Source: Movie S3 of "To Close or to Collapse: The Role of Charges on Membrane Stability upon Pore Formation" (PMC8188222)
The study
The authors make giant unilamellar vesicles (GUVs), cell-free lipid bilayer spheres, from neutral and negatively charged lipids in varying ratios. They porate them with a strong electric pulse or a detergent, and test how membrane charge, lipid unsaturation and ions in the medium affect what happens to the membrane.

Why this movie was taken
It is part of the basic description of how charged vesicles respond to a pulse, here following membrane and contents together by confocal microscopy. The GUV is POPC:POPG 1:1 (half charged lipid), prepared in sucrose and diluted in glucose. Green is the membrane dye DPPE-NBD (0.5 mol%); red is the water-soluble dye sulforhodamine B (SRB, about 2.5 µM) encapsulated inside. The GUV contains a couple of smaller vesicles. A single DC pulse (3 kV/cm, 150 µs) is applied; its exact time and the field direction are not stated. Single panel, 16 frames; the printed clock runs from 0 to 0.953 s, roughly 64 ms per frame. No scale is given.

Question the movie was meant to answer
How do the membrane, the encapsulated dye and the enclosed smaller vesicles of a charged GUV respond to an electric pulse, and how fast?

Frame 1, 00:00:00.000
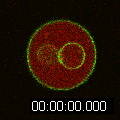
The system is a cell-free lipid compartment: a giant vesicle whose single outer boundary is probably one bilayer of POPC and negatively charged POPG, enclosing sucrose and SRB, with smaller vesicles inside. A bilayer like this normally holds back a charged, water-soluble dye such as SRB, because exposing its oily core to water costs energy. A strong pulse charges the membrane like a capacitor, most strongly at the poles facing the electrodes, until lipids rearrange into pores. Each pore's fate then depends on membrane tension, which widens it, against edge tension, which closes it. In neutral POPC vesicles, pores typically reseal within tens to hundreds of milliseconds; the experiment asks whether half-charged membrane does too, and what happens to the contents.

At this moment the barrier looks intact. The NBD-labelled membrane forms a continuous, smooth circle, and SRB fills the lumen with almost none outside, so there is no sign of poration. One inner vesicle is cut near its equator and also holds SRB, presumably trapped during formation. Its neighbour gives only a diffuse membrane signal, probably because the optical section grazes its cap. Membrane signal is denser on the side where the two approach, perhaps contact or extra trapped lipid.

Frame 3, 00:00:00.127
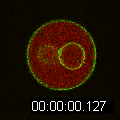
The charged bilayer is still holding its contents, and nothing has visibly changed over these 127 ms. The NBD-labelled outer membrane stays closed and circular, SRB fills the lumen without a plume or a drop in signal, and the enclosed vesicle keeps its size and its own dye. The pulse has therefore probably not arrived yet, which makes this stretch a baseline: half-charged membrane, left alone, is a stable barrier on this timescale, and imaging itself causes no obvious leakage or bleaching. A 150 µs pulse is far shorter than one 64 ms scan, so at most a line or so could be recorded during it; what can be seen is its aftermath. Pores too small to resolve, or a brief loss of very little dye, cannot be excluded.

The dense membrane signal where the inner vesicles approach each other shifts slightly along the boundary. That would fit a small lipid clump or contact zone jostled by thermal motion, but the shift is close to the noise.

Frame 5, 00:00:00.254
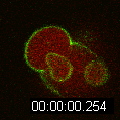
The half-charged membrane has failed by bursting: one visible pore opened and kept widening, with no sign of resealing so far. The pulse probably fell partway through the 0.190 scan, because outer and inner membranes both kink at one scan level while everything scanned before it is undisturbed. Roughly 10 ms further into that scan the NBD-labelled outer membrane already has a gap nearly a third of the vesicle's diameter wide, with SRB seeping out. By now most of that side is open, and the remaining membrane has drawn back into a rounder cap about 70% as wide as the original, still full of SRB. Membrane tension, which also squeezes the contents out, is probably beating a weakened edge tension: in other PC vesicles, 50% anionic lipid, PG included, roughly halves it [PMC9710609].

A faint membrane skirt trails outward from bright cusps at the rim, probably lipid left behind as the rim recedes. In companion recordings of this composition the rim turns flat membrane into tubules.

SRB leaves through this opening, as do the inner vesicles: one is outside, the other stretched at the mouth. Both look closed and still hold dye, perhaps because their smaller radius and the outer membrane limited their charging.

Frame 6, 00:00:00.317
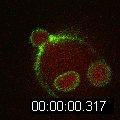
The burst is nearly complete: in one 64 ms interval the pore rim swept over most of the remaining membrane, leaving a small bud opposite the original opening. The bud is about a third of the cap's former width, so resealing of the original vesicle is now very unlikely. It still holds SRB, and its mouth has narrowed between two bright NBD-labelled cusps. Membrane signal runs across the mouth, but whether it has closed is unclear.

The receding rim sheds lipid rather than spreading it back over the cap. The skirt now extends up to the bud and is densest near the rim, while its older parts have moved far less than the rim itself. This supports reading it as a wake of membrane left behind, probably tubules or small fragments below resolution.

SRB in the former lumen has dimmed to about half as it mixes with the medium. The inner vesicles now stand out against it, still closed and dye-filled. The one stretched at the mouth has been freed and has a smooth outline, but it is still clearly oval, with its long axis turned: it has left the opening without yet relaxing.

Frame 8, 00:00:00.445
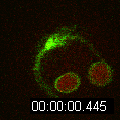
The original vesicle has now lost its last enclosed compartment. Between clock 0.317 and 0.381 the bud vanished, and a dense NBD-labelled clump took its place where the two cusps had flanked its mouth. The bud's mouth therefore probably never sealed, and the same opening consumed the bud within one 64 ms interval, gathering its lipid at the rim. Drift out of the optical section is possible, but fits the new clump less well. Collapse of the outer membrane thus took between roughly 0.12 and 0.18 s from the probable pulse.

By 0.445 the clump has changed little, and SRB in the former lumen has fallen to about a seventh of its starting level above the medium. The remaining lipid does not mark the old outline: beside the clump it lies well inside it, along the path the retreating rim took, and it no longer works as a barrier. Small SRB molecules diffuse away quickly, whereas the tubules or fragments are large enough to linger.

Both released vesicles keep their size and most of their dye, so any pores they had must have been small or short-lived.

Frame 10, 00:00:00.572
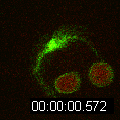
The system has passed from rapid collapse to slow relaxation: with no closed outer membrane left, neither membrane tension nor a receding pore edge drives it any further. Over 127 ms, about the time the pore took to open most of the vesicle, the NBD-labelled clump only drifts inward, toward the former lumen, by about 4% of the original vesicle diameter, and shows no clear loss of compactness. Residual flow toward the old opening, or slow pulling together of connected tubules, could move it. The lipid wake keeps its arc and shows no sign of reassembling into a closed vesicle.

The two released vesicles still hold their SRB against a lumen region now nearly matching the medium, so their barriers remain effective. One stays oval well after leaving the mouth, only slightly rounder than before. Tension would normally round a free vesicle quickly, so it probably has slack membrane, or is held by lipid debris beside it; a single optical section cannot distinguish these.

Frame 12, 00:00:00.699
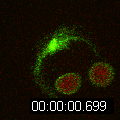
Only slow relaxation remains: the lipid left by the burst keeps its place over another 127 ms, while the oval vesicle goes on rounding gradually and both released vesicles stay closed. Both still hold SRB at about the same level, while the former lumen keeps only about 6% of its original signal above the medium. Any leak still open must therefore be too slow to detect over this time, which argues against persistent large pores.

The oval vesicle's length-to-width ratio falls from about 1.3 to 1.25 with its section area unchanged, so membrane and contents are being redistributed rather than lost. Rounding this slowly suggests a weak restoring tension, as expected for slack membrane, although lipid debris alongside could still be holding it back.

The NBD-labelled clump stays compact and nearly still. The wake keeps its brightness on both sides, so its tubules or fragments are not measurably dispersing.

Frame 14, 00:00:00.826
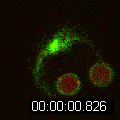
The vesicle that had been oval continues its slow relaxation and is now nearly round, its length-to-width ratio down to about 1.1 from about 1.25 at 0.699. Its section area is unchanged and it still holds SRB, so it has redistributed membrane and contents rather than lost volume through a lasting leak. The change is the latest part of a gradual rounding that began soon after it left the mouth, rather than a sudden release. Weak tension in slack membrane would explain such slow recovery, and so would debris gradually letting go. Simple rotation of an elongated vesicle fits less well, because the section should then have shrunk as it rounded.

The NBD-labelled clump stays compact. The thin lipid wake nearest the other released vesicle looks less crisp, but the amount of lipid signal there is within its earlier range, so there is no good evidence that it is dispersing, and nothing suggests that it is resealing. The other vesicle remains closed and dye-filled.

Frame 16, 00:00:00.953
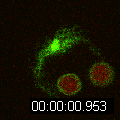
The collapsed vesicle shows no recovery by the end of the movie, roughly 0.76 s after the first visible opening. The NBD-labelled clump stays compact and the thin wake beside the rounder released vesicle persists with no measurable loss of lipid, so the debris is long-lived but does not reassemble.

The formerly oval vesicle stays nearly round: its length-to-width ratio is about 1.15 at 0.890 and 1.1 at 0.953, differences comparable to scan-to-scan scatter in its round neighbour. Its rounding has thus largely held, which fits slow relaxation better than shape fluctuation. Both released vesicles still hold SRB, so neither has a detectable lasting leak.

Overall, one pulse destroyed the outer half-charged membrane in less than 200 ms and emptied its lumen, yet spared the enclosed vesicles, presumably of similar composition. Composition alone therefore doesn't dictate bursting; size, tension and shielding probably matter too. Attributing the burst to POPG needs neutral vesicles for comparison; in other work, neutral POPC vesicles given the same pulse reseal in about 50 ms, whereas some rich in anionic lipid burst [PMC10919074].

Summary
This giant vesicle is a cell-free compartment: one thin lipid boundary, half of it charged POPG, holds SRB and two smaller vesicles. From 0 to 0.127 s that barrier stayed closed. The pulse probably fell during the 0.190 s scan, where the membranes kink partway down; roughly 10 ms later in that scan the NBD-labelled membrane had a gap nearly a third of its diameter wide and SRB was escaping. By 0.254 s one pore had opened much of a side. The remaining membrane had pulled back into a rounded cap still full of dye, while the inner vesicles were leaving. The pore rim kept receding, leaving a bud at 0.317 s and only a dense lipid clump by 0.381 s. Tension probably drove the opening at first, with edge tension too weak to close it. The rim also left lipid behind, so membrane was lost as the pore grew. SRB in the former lumen fell to about half at 0.317 s, a seventh at 0.445 s and a few percent at the end. From 0.445 to 0.953 s the clump drifted slightly inward without resealing, one released vesicle slowly rounded, and both kept most of their dye.

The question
The outer membrane bursts through one expanding pore and collapses in less than 200 ms, probably 0.12–0.18 s after the pulse. SRB spills from 0.190 s; about 14% of its signal above the medium remains in the former lumen at 0.445 s and about 4% at 0.953 s. The enclosed vesicles are released, one stretching at the mouth (0.254 s), and still hold SRB at 0.953 s. The movie answers how this vesicle responds clearly, and how fast to within about one 64 ms scan. It answers only partly for charged vesicles generally: there is one vesicle and no neutral control. A companion recording of the same composition instead keeps a large pore open for more than 2 s, so bursting is not the only outcome. Pore nucleation is unresolved. Brief poration of the inner vesicles cannot be excluded: their SRB signal is about a quarter lower than before the pulse, which may only reflect the loss of dye around them.

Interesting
1. The enclosed vesicles survive a pulse that destroys their container. Their smaller radius, lower tension or electrical shielding could limit charging; radius and shielding together are the leading explanation. Survival is clear; the movie does not report the cause. Pulse free vesicles of matched size and composition, and compare enclosed ones using high-speed imaging and a small dye added outside to report brief pores.

2. The receding rim leaves a lipid wake and finally a compact clump, rather than returning all its membrane to the cap. The wake lies along the path of the rim, not on the old outline. Companion recordings resolve tubules there; forming them would remove area and hinder closure. Shedding is fairly certain; its structure is unresolved here. Fast volumetric or super-resolution imaging could resolve it; varying POPG fraction or salt would test whether charge controls it.

3. One released vesicle is stretched at the mouth and then rounds slowly, its length-to-width ratio falling from about 1.5 at 0.317 s to 1.1 at 0.826 s at nearly constant section area, while it retains dye. Weak tension in slack membrane, or debris gradually letting go, could explain it; simple rotation fits less well. I favour slack moderately. Volumetric imaging and contour-fluctuation analysis, or micropipette aspiration, could distinguish these.

